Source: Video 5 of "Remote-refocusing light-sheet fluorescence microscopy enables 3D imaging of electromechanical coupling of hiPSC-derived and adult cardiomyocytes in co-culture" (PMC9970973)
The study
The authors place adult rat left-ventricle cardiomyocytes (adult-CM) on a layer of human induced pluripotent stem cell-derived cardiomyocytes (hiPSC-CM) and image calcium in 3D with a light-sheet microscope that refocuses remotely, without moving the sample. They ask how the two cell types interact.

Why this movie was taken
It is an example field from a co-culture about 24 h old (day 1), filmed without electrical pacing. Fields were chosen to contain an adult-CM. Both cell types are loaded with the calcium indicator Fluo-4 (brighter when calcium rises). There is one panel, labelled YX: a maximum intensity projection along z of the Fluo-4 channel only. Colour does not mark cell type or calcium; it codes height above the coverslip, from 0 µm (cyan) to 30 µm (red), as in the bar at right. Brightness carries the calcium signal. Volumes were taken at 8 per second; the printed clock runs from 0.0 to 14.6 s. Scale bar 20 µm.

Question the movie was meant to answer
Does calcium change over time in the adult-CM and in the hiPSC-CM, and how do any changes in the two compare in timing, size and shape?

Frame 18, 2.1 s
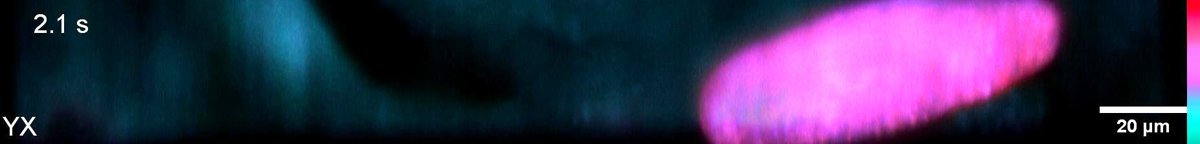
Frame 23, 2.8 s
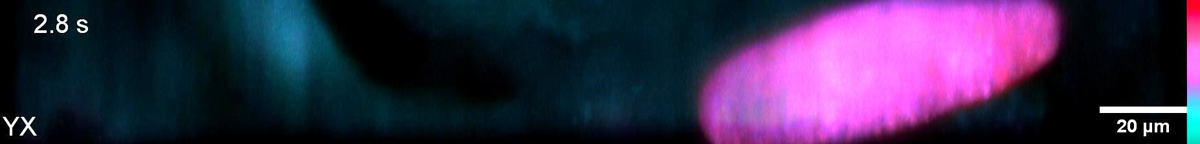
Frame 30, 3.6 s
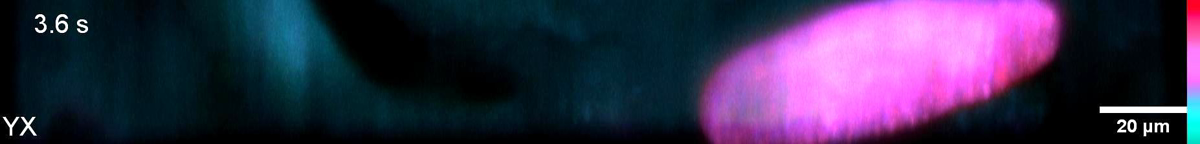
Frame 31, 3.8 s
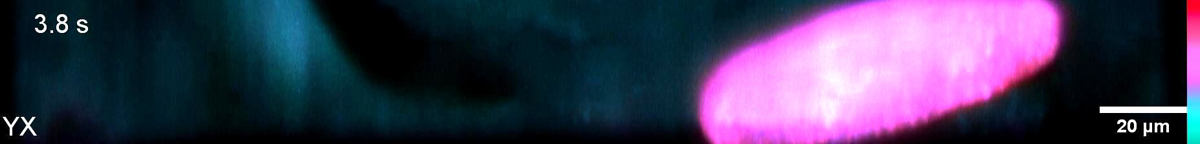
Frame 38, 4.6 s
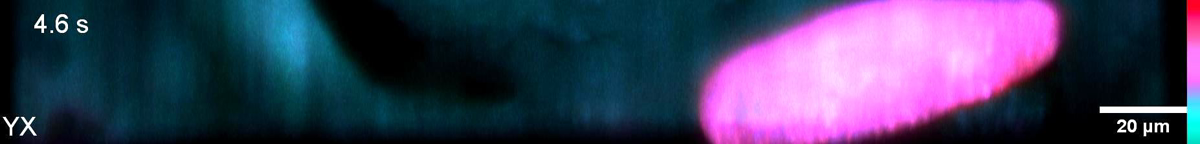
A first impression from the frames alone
The end releases keep a clock-like beat of about 2 s that whole-cell transients do not reset. Seen: the events at 2.1, 6.0, 8.0, 12.0 and 14.0 s lie about 31, 16, 32 and 16 volumes apart, so all fit one period of nearly 16 volumes (about 2.0 s) to within about one volume. The beats due near 4.0 and 10.0 s fall inside the shared transients. Established: spontaneous release in an isolated myocyte depends on store refilling and ryanodine receptor recovery, so it usually jitters and would be delayed by a large release. Inference: a pacemaker independent of the adult-CM store drives the ends, such as an unrecorded 0.5 Hz stimulus, a periodic instrument event, or an unseen electrically active neighbour. A rhythm this regular in a field described as unpaced deserves checking, because it could also affect the shared beats.

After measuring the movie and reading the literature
Heart cell ends fire on a two-second grid
In one recording labelled as unstimulated, both ends of one adult heart cell released calcium together five times on an exact two-second grid that its full beats did not reset, which fits a stray pulse from the laboratory's own 0.5 Hz stimulator better than a natural rhythm, though the cause is untested.

The one test that would settle the cause, reading the stimulator signal saved with this file, cannot be run from the movies. What can be settled is the rhythm.

Both ends of this adult heart cell release calcium five times, in the same volume each time. All five steps exceed every control step at the left end and at the right end; none does in the middle of the cell or in four hiPSC-CM regions, and the cell outline stays still. In the thinner cut of Video 4 the right end is clear in only two of five. The main movie has lost one volume between file frames 37 and 38. In Video 4, the same acquisition, the events lie at 18, 50, 66, 98 and 114, spaced 32, 16, 32 and 16 volumes. The period is 2.00 s within 0.02 s.

The two whole-cell transients do not reset it: the next end release comes 19 and then 22 volumes later, both on the grid. The transients themselves begin off the grid. Three further grid beats fall inside transients and show no step. The ends may be refractory then, or the clock may not have acted; I cannot tell.

Natural store release usually jitters. With 10% jitter this pattern would arise in 0.15% of trials, with 2% in 24%, so an unusually steady natural rhythm is not excluded. Two ends about 80 um apart firing within 125 ms, with no wave between them, suggests an electrical trigger.

Two seconds is the pacing period used in these dishes. The chamber wires run either side of the optical axis, and cells were chosen lying across the light path, so a field would probably run along this cell and polarise its ends. I infer a weak, unrecorded 0.5 Hz pulse, at about 60%. Against it: the take is labelled unpaced and came before the paced one, the hiPSC-CM follow none of the five beats, and none of three other unpaced fields shows such events. The left end is always stronger, but it is stronger in the shared beats too, so this says little about polarity.

The paper does not report the end releases; Fig 5c uses a box away from the ends. The nearest paper opened, PMC9971815 from the same group, finds paced transients starting about 2 ms earlier at cell ends, not isolated end releases. What is left is one cell and five events. If pulses were present, the shared beats would still be off the clock, so the synchrony shown for this field would stand, but the word unpaced would not.

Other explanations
(1) Endogenous release rhythm in the cell ends, about 17%. For: end releases and waves are common in loaded myocytes, and the missing steps at frames 2, 34, 82 suit a store that must refill. Against: needs about 2% jitter or less, no reset by two whole-cell releases, and two far ends in one volume in 5 of 5 events. (2) An active neighbour outside the field, weakly coupled at both ends, about 12%. For: neighbouring cells beat, and this would be too weak to fire the cell. Against: visible hiPSC-CM step at 0 of 5 events and beat about every 5.6 s; exactly 2.00 s would be chance. (3) Another periodic disturbance from the rig producing a real calcium response, about 9%. For: computer-clocked hardware. Against: the published timing diagram has only a per-volume cycle. (4) Optical, motion or file artefact, about 2%. Against: only the ends rise, with slow decay; mid-cell and hiPSC-CM 0 of 5; edges still. The file faults found (missing volume in Video 5, over-bright frame 80 in Video 4) are not at event times.

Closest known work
Nearest opened: PMC9971815 (same group, passages read): single rat myocytes under declared 0.5 Hz field pacing start their transients about 2 ms earlier at the cell ends. Same: 0.5 Hz, 2 ms pulses, ends favoured. Different: full transients; no isolated end releases. PMC9970973 (source, opened): same cell, not reported. PMC4246583 (opened, passages): non-excitatory field pulses alter rabbit myocyte calcium, but given in the refractory period and measured whole cell. PMC9665944 (opened, passages): much stronger pulses on rat myocytes, orientation-dependent, later spontaneous releases. PMC6062622 (abstract only): recovery of release channels as a timing mechanism after beats. Left as new: paired, isolated end releases on a 2.00 s grid in one co-cultured adult cell, not reset by two shared beats. Older shock literature on cell-end polarisation was not found in open search, so absence in print is not shown.

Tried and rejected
Dropped frame as source of the rhythm: rejected, it blurred it. Saturation making events look end-only: rejected in unsaturated green and Video 4. Motion, flash or refocus jump: rejected. Reset by transients: rejected on 2 transients (19 v 22 volumes). Shared beats started by the same clock: rejected on 2 (off grid). Releases at the 3 hidden beats: none seen. Polarity from left-right ratio: weakened, since the left is larger in shared beats too. Repeat elsewhere: 0 of 3.

